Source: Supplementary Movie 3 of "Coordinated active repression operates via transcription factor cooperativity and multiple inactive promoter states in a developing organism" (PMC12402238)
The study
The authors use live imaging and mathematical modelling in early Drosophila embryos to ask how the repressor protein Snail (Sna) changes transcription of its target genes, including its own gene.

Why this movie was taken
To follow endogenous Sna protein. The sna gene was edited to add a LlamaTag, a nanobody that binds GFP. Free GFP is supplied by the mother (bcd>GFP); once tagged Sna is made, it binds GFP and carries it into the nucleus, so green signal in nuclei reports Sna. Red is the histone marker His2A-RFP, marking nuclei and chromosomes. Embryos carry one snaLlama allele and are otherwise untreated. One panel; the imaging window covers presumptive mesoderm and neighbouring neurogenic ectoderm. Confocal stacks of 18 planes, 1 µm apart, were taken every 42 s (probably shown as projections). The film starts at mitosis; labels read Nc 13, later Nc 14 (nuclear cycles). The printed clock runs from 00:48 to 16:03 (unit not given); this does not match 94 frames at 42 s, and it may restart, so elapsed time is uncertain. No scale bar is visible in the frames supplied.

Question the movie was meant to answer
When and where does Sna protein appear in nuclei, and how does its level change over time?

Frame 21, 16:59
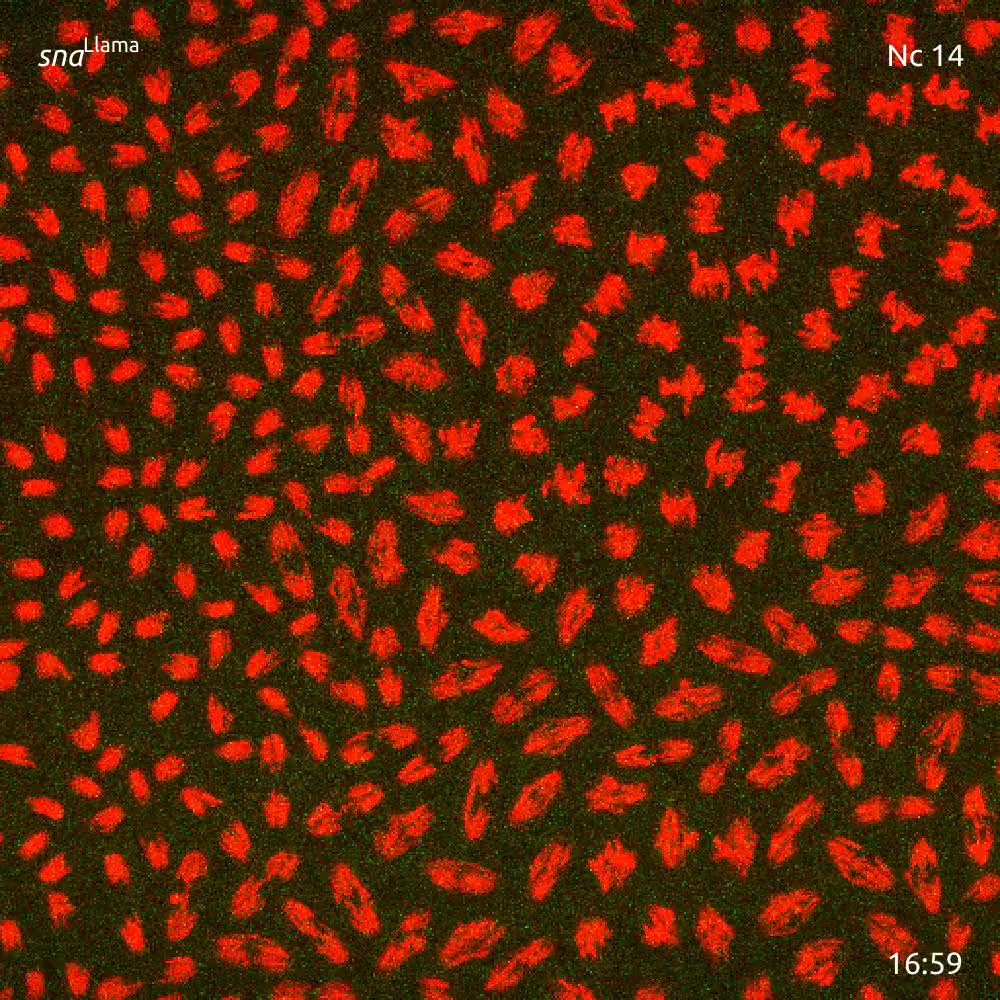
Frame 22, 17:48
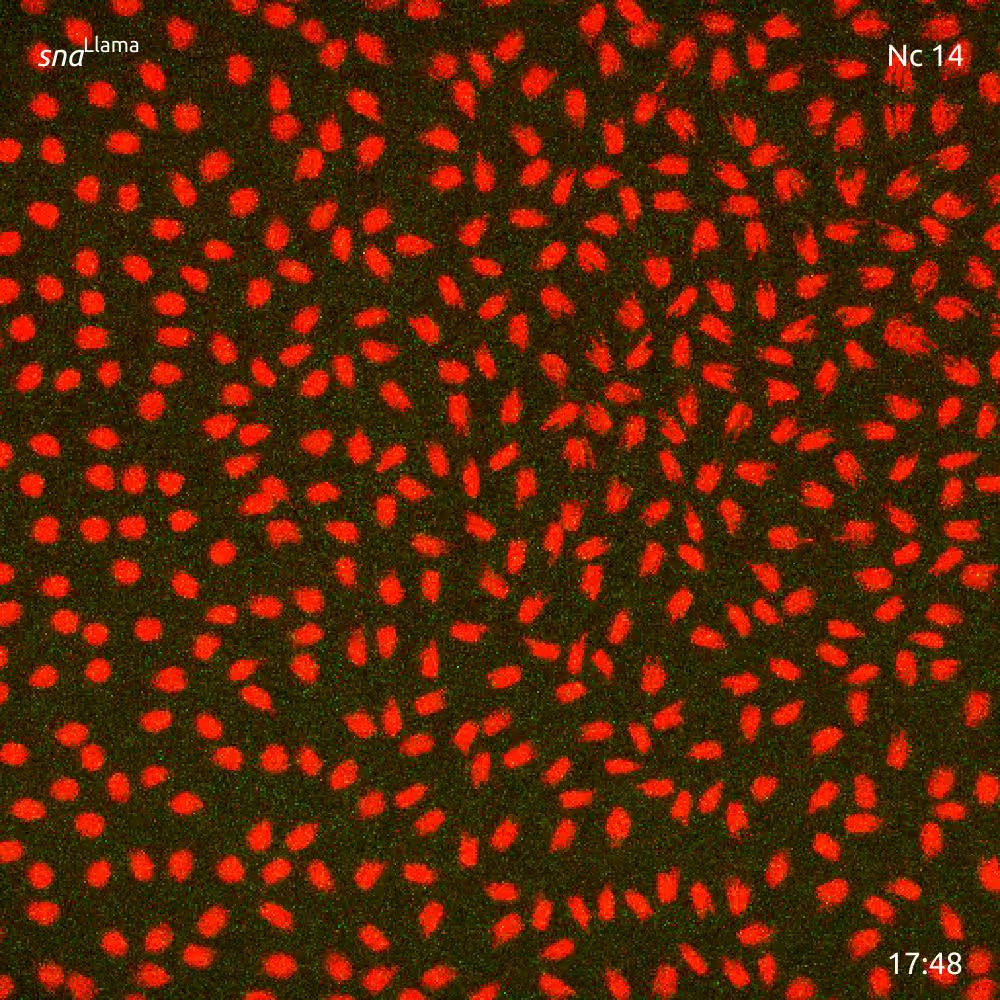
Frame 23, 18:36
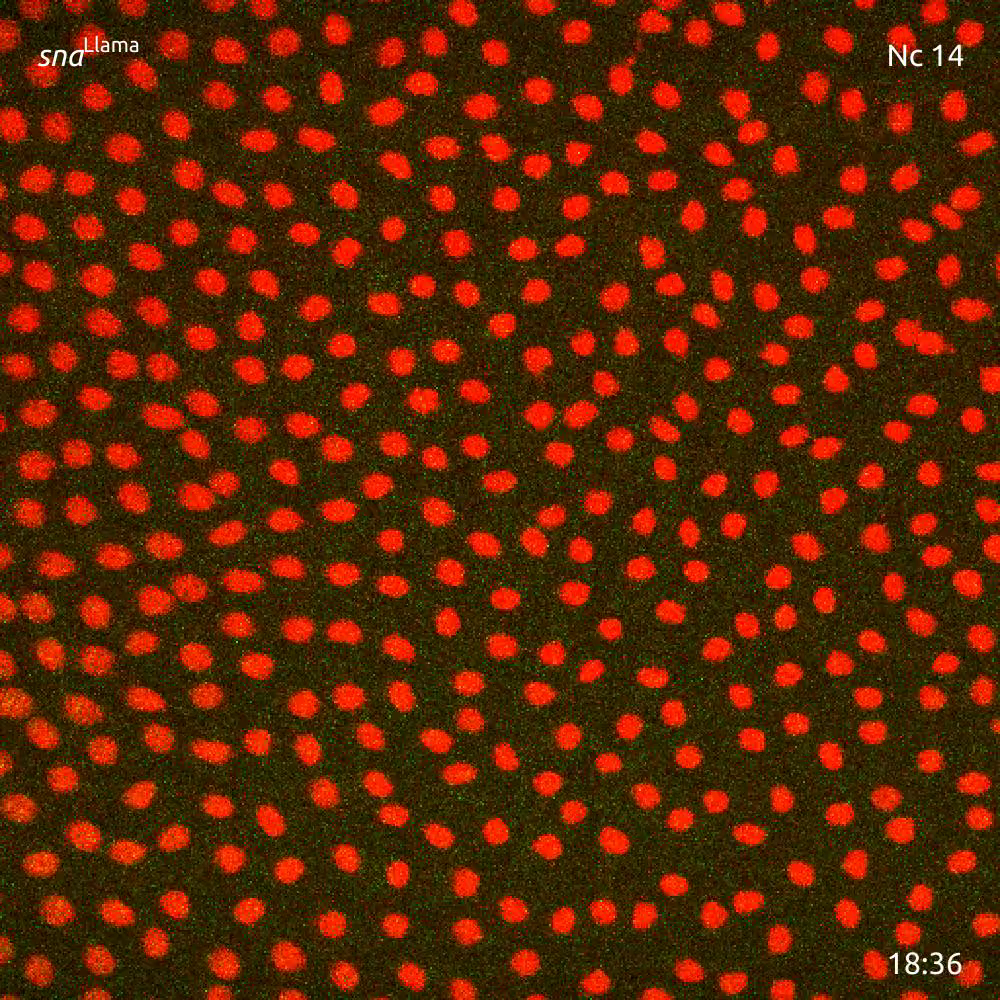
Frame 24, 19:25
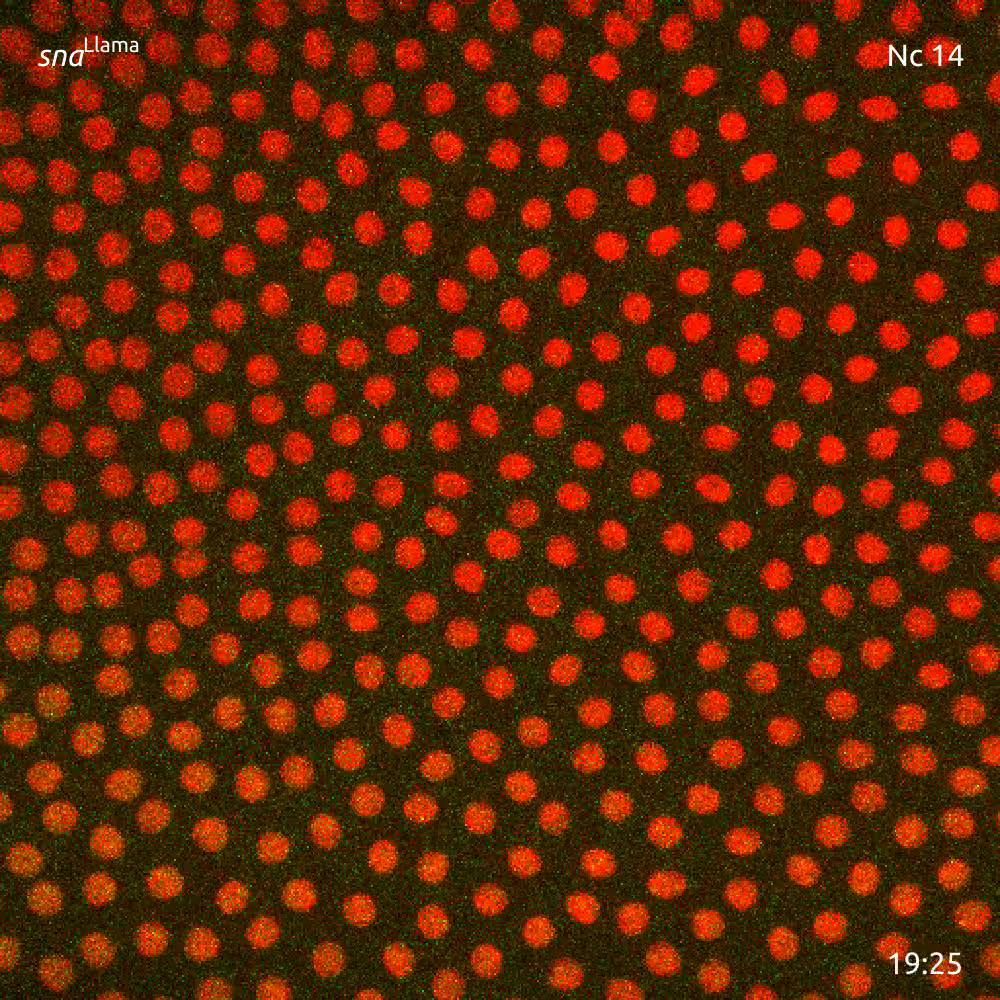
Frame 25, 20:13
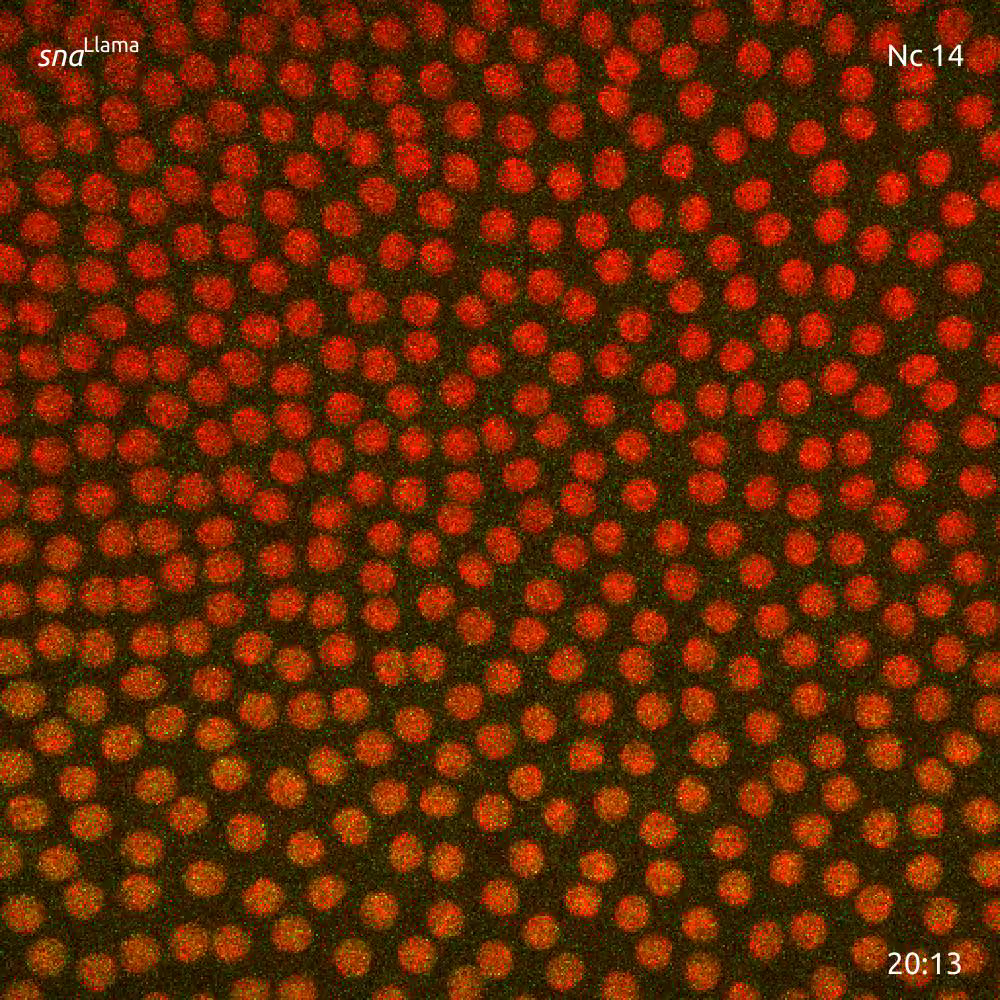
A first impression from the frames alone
Sna spilled at mitosis stays local and restores the domain in daughter nuclei. Seen: as nuclei lose GFP, the cytoplasmic haze brightens on the Sna side only, keeps its gradient through anaphase, then drains by about half of its excess as daughter nuclei refill in the same graded domain. Equally early ectodermal nuclei stay low. Known: the cytoplasm is shared before cellularization. Inference: the brief mitosis and slow effective diffusion let protein position survive division, a short-term protein memory that could give mesoderm nuclei repressor before new transcripts are made. Locally surviving mRNA is the main rival source.

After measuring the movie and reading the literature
Snail's pattern blurs at division, then returns
In one filmed fly embryo, the repressor Snail spills from dividing nuclei into the shared cytoplasm, stays mostly on its own side while fading and blurring, and then quickly refills daughter nuclei in about as sharp a pattern as before; whether leftover protein alone or also new protein from old messages does this was not tested.

What is untested comes first. There is one tagged embryo, no translation block, no photoconversion and no z-stack, so the cause of refill is inference.

Before cellularization, fly nuclei share one cytoplasm, and each division opens the nuclear envelope. A repressor with a bounded territory could lose it. The first reader's observation is real. Green nuclei on the mesoderm side disappear at frames 18-19 while cytoplasm there brightens, more than dorsally in 10 of 10 image strips. The previous mitosis in the same film shows almost no gradient. Dorsal nuclei that re-form early stay dim. As daughters fill, the haze drains almost completely by frames 24-25, rather than by half.

The gradient is not simply kept. Its ventral excess falls between frames 19 and 22 in 10 of 10 strips, and the late pool is more blurred than the nuclei it feeds in 9 of 10 (medians 0.37 and 0.14). Against this, with another baseline the four rightmost strips are no different from daughters within noise, single frames scatter, and tissue flow during anaphase could not be measured. Daughters are sharper than mothers in only 7 of 10 strips, so I claim only 'about as sharp'.

Refill is fast. Nuclear contrast exceeds the mothers' in 10 of 10 strips by frame 25. A volume proxy matches pre-division content then and is 1.6 times it by frame 28. In six other embryos the paper plots sna reactivation about 4-5 minutes after anaphase (Fig. 1c), and Movie 1 agrees. New transcripts are therefore an unlikely source for the first refill, although they could begin to contribute to the later rise.

I judge carry-over of protein likely. My best reading adds local translation of cycle-13 mRNA (about 55%); protein memory alone remains a serious rival (about 30%), because maximum projection hides protein spreading below the nuclei. In cycle 13 the first refill was broader and sharpened later, so a sharp first refill is not a general rule.

The paper shows the mitotic panel and plots nuclear rise (Fig. 3c-e), but I found nothing on cytoplasmic haze or carry-over in the parts read. The nearest known result is Bicoid, which leaves nuclei at mitosis and returns to nearly the same level; GAF is largely displaced to cytoplasm too. Snail is a new case of that behaviour. Only the blur followed by restoration may be new, and its cause needs a translation block or photoconversion.

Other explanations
(a) Protein memory alone: about 30%. For: same domain; haze drains as nuclei fill; nuclear proxy f25 55.8 against f17 57.8; flattening not secure in the right strips. Against: blurred pool in 9/10 strips under the main baseline; 1.6x overshoot by f28. Spread in depth, poorly seen in maximum projection, could rescue it.
(b) Translation of old mRNA alone: about 10%. For: projected excess falls to about 38% by f22, then rises about 4.5-fold. Against: haze drains exactly as nuclei fill.
(c) Optical/display artefact as the main cause: about 5%. Against: nc12-13 baseline nearly flat, no meaningful saturation, blue flat, dorsal nuclei low. Depth change not measurable.
(d) Retention on chromosomes: not supported; no chromosome-shaped green by eye, core minus cytoplasm 0.7-2 levels ventrally against about 0.5-1 dorsally in f19-22. Weak retention not excluded.

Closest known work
Nearest opened: PMC2578877 (passages): Bicoid leaves nuclei in mitosis and returns to nearly the same nuclear concentration, gradient stable over cycles 10-14. Same release-and-return; differs as maternal, long-range AP gradient.
PMC8897465 (passages; same lab): GAF largely displaced to cytoplasm with a chromosomal pool, nuclear and cytoplasmic traces nc13-14; Zelda not retained. Same kind of trace, no spatial domain.
PMC8077512 (passages): zygotic hb mRNAs translated in nc12-13 and present in early nc14; translation in mitosis named as future work. Makes the mRNA source plausible; not Sna.
PMC10911119 (passages): Bicoid FCS, mitosis not explored. PMC3046954 (passages): bcd mRNA/protein; no mitotic cytoplasm passage. PMC11330768 (opened): no mitosis passage returned.
Left as new: a zygotic repressor with a boundary, seen spilling, blurring and refilling. The LlamaTag method paper was not found and the 2007 Bicoid nuclear-dynamics paper was unavailable; untested leads.

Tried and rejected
Bleed-through and uneven light: nc12-13 mitosis baseline, rejected as main cause. Cytoplasmic shape with three baselines and per strip: flattening mostly holds, not secure on the right. 'Sharper than mothers': only 7 of 10 strips, dropped. Diffusion forecast from the f17 profile: blur of 300-400 px gives 0.37-0.43 and amplitude 0.65-0.49, close to f21-22 in shape; no diffusion constant, as pixel size was not established. 'Slow effective diffusion' is therefore not measured. Drift through anaphase: method failed. True protein balance: impossible from a maximum projection. Movie 1 as negative control: imperfect.

